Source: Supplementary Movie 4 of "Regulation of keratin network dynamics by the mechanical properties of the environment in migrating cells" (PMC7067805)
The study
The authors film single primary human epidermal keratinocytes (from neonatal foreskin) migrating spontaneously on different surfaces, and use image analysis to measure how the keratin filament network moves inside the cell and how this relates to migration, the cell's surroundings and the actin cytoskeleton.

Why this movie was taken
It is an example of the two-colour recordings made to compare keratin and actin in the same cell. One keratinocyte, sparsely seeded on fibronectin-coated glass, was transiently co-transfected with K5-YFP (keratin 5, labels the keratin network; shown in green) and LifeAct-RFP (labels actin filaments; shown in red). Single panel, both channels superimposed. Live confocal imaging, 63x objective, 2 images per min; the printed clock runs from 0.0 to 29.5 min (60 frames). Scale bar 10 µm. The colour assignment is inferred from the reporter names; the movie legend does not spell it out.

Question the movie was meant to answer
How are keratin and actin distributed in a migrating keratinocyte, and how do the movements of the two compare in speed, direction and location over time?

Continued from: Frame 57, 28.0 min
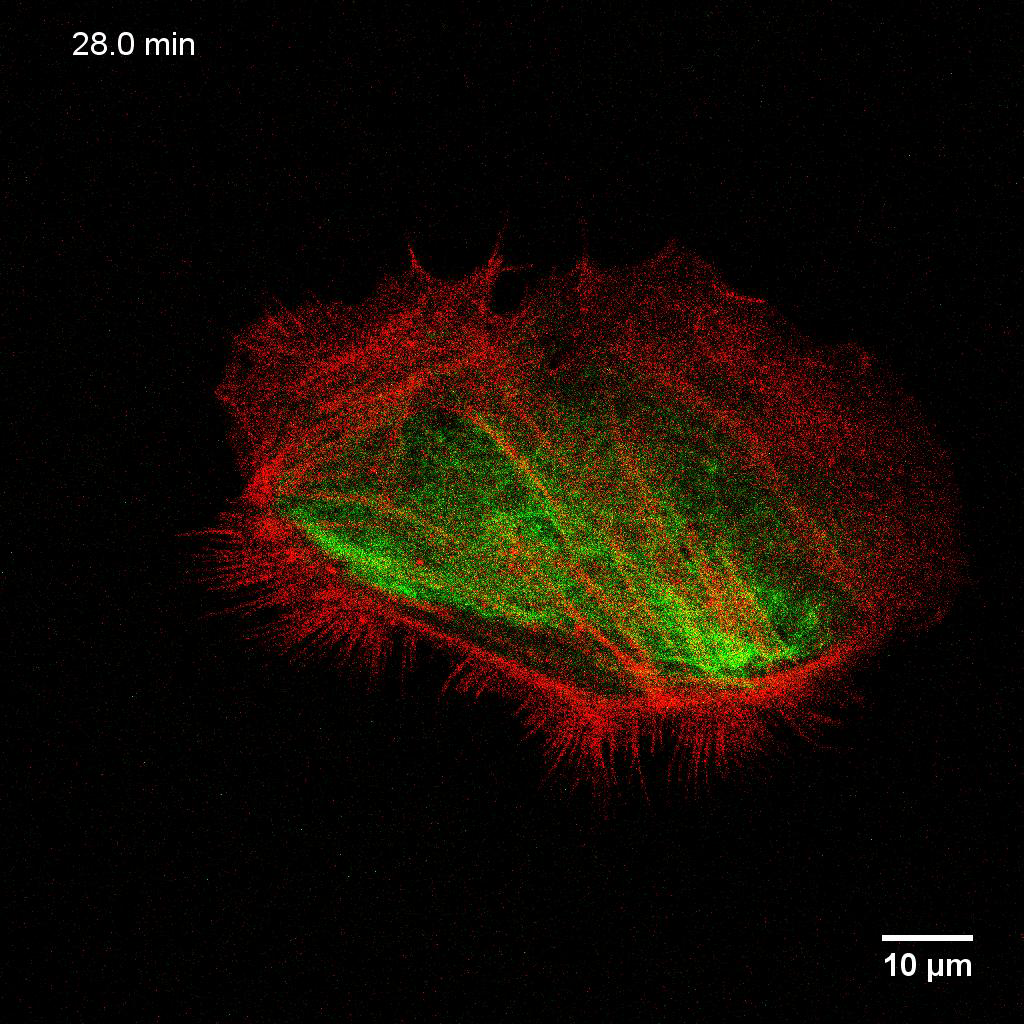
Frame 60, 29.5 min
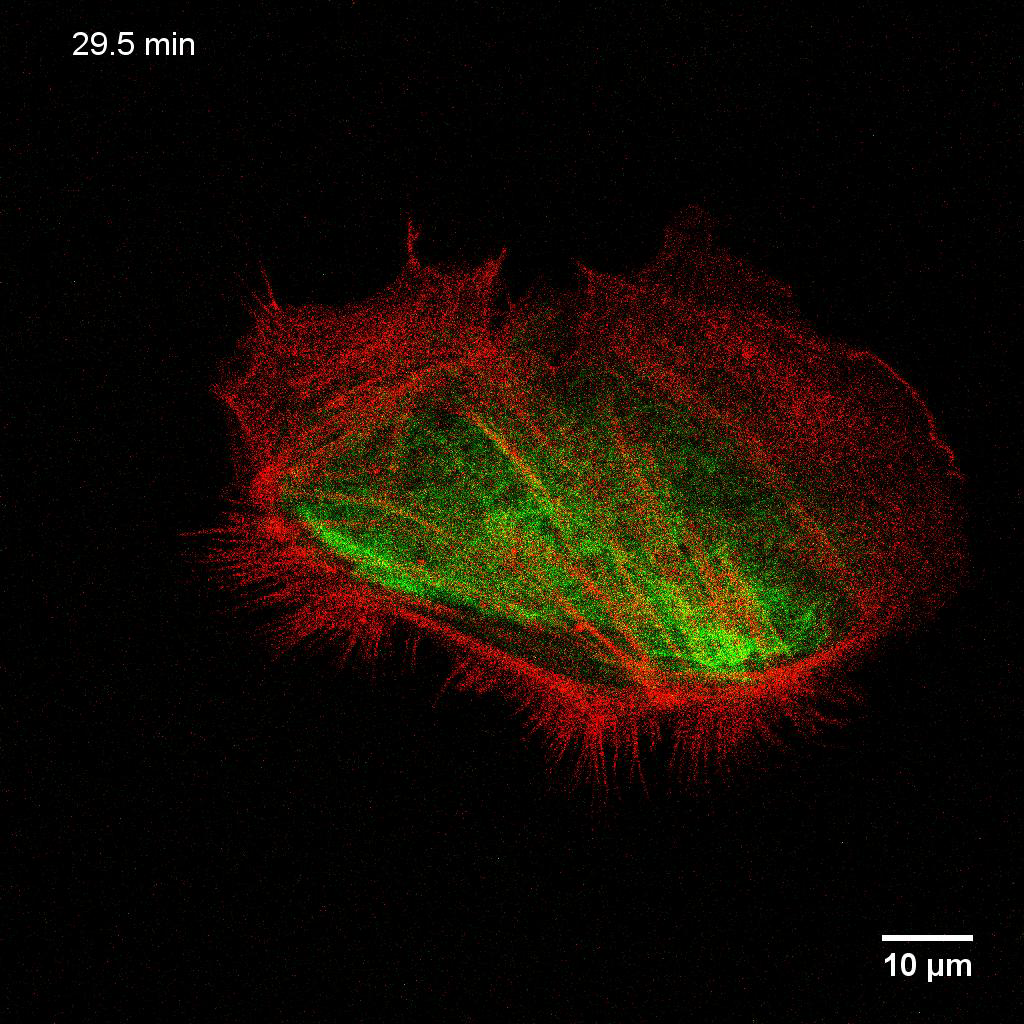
The front keeps protruding unevenly while the rear and interior change little. Beside the central notch, actin extends a lobe about 3.5–4 µm in 1.5 min, and the advancing flank gains about 1 µm and acquires a thin, bright actin rim, probably a ruffle. The slender actin bridge beside the gap disappears early and the gap opens into a deep notch, supporting incomplete bridging over failed attachment of an established sheet.

The keratin wisp that already pointed at this notch holds its place as the margin retracts toward it, so here keratin ends close to the cell edge without having moved. Its elongated shape suggests a sparse strand of network rather than purely unassembled protein, though single filaments are not resolved. The new lobe lacks clear keratin.

At the dense corner, keratin shifts inward by about 0.5 µm. The interior bundles stay fixed. Over the movie, then, actin remodels quickly at the front, while keratin is drawn in at the rear and thickens behind the front, so that the keratin-rich zone keeps pace with the cell.

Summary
This keratinocyte migrates about 13 µm in 29.5 min (0.44 µm/min), obliquely, by adding actin-rich sheet at its front while contraction draws in its rear. From 0 to 8 min the rear retracts faster than the front gains and the cell area falls by about 8%. From 12 to 16 min broad lamellae form beyond a nearly fixed actin band. From 20 min protrusion spreads along one flank, then resumes on the forward part of the other. By 29.5 min the front is locally 8–14 µm ahead, with a deep central notch.

The rear actin is renewed as it moves. At the dense keratin corner the first arc travels in with keratin and dissolves (4–12 min), while a second arc forms about 3 µm behind it, gains its own thin keratin strand and closes up on the dense keratin (16–28 min). Interior actin bundles stay fixed. Myosin contraction, branched-actin growth and adhesion are inferred, since none was labelled; rear actomyosin contraction is known in these cells [PMC10881163].

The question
The movie answers this partly. Distribution is clear: actin reaches the whole margin, whereas keratin stays behind the leading sheets and is densest toward the rear. At the dense corner keratin moves inward 10–11 µm (0.36 µm/min), always with an actin arc beside it, though not the same arc throughout. At the trailing end the two move together, 15–17 µm (0.5–0.6 µm/min). In the interior neither shows net movement, except that keratin near the main bundle creeps toward the front at under 0.1 µm/min past immobile actin.

At the front the actin edge is faster, up to 2.5 µm/min locally, and reverses, while keratin follows at a distance: the keratin-rich zone extends forward by about 10–13 µm over the movie, close to the front's own advance. Edge displacement is not filament flow, and faint structures near the margin cannot be tracked, so retrograde flow of actin and keratin in the lamella remains unmeasured.

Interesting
1. Keratin crosses the cell largely without sliding. The region behind the final rear edge loses over 90% of its K5-YFP, the rest of the cell gains a similar amount, and the total stays within about 10%; signal in the static interior rises 3.5-fold. This is well measured, but its cause is open: filaments could assemble in place from subunits released at the rear, or the thicker cell body and its keratin could move forward above the static lower layer. In keratinocyte sheets, new keratin filaments form at nascent hemidesmosomes near the leading edge [PMC7924876]. Photoconverting rear keratin and taking fast z-stacks would separate these.

2. The rear arc is replaced rather than simply dragged in, and new keratin appears beside the replacement. Contact with fresh actin may gather or nucleate keratin; I am fairly sure of the sequence, in one cell. Myosin and plectin markers, with and without blebbistatin, would test the coupling.

3. The oblique actin bundles stay put while the rear advances about 10 µm toward the front and keratin slips slowly past them. They may be adhesion-anchored stress fibres with little grip on keratin. Immobility is certain, the cause is not. A paxillin marker and laser cutting of the bundle would test it.

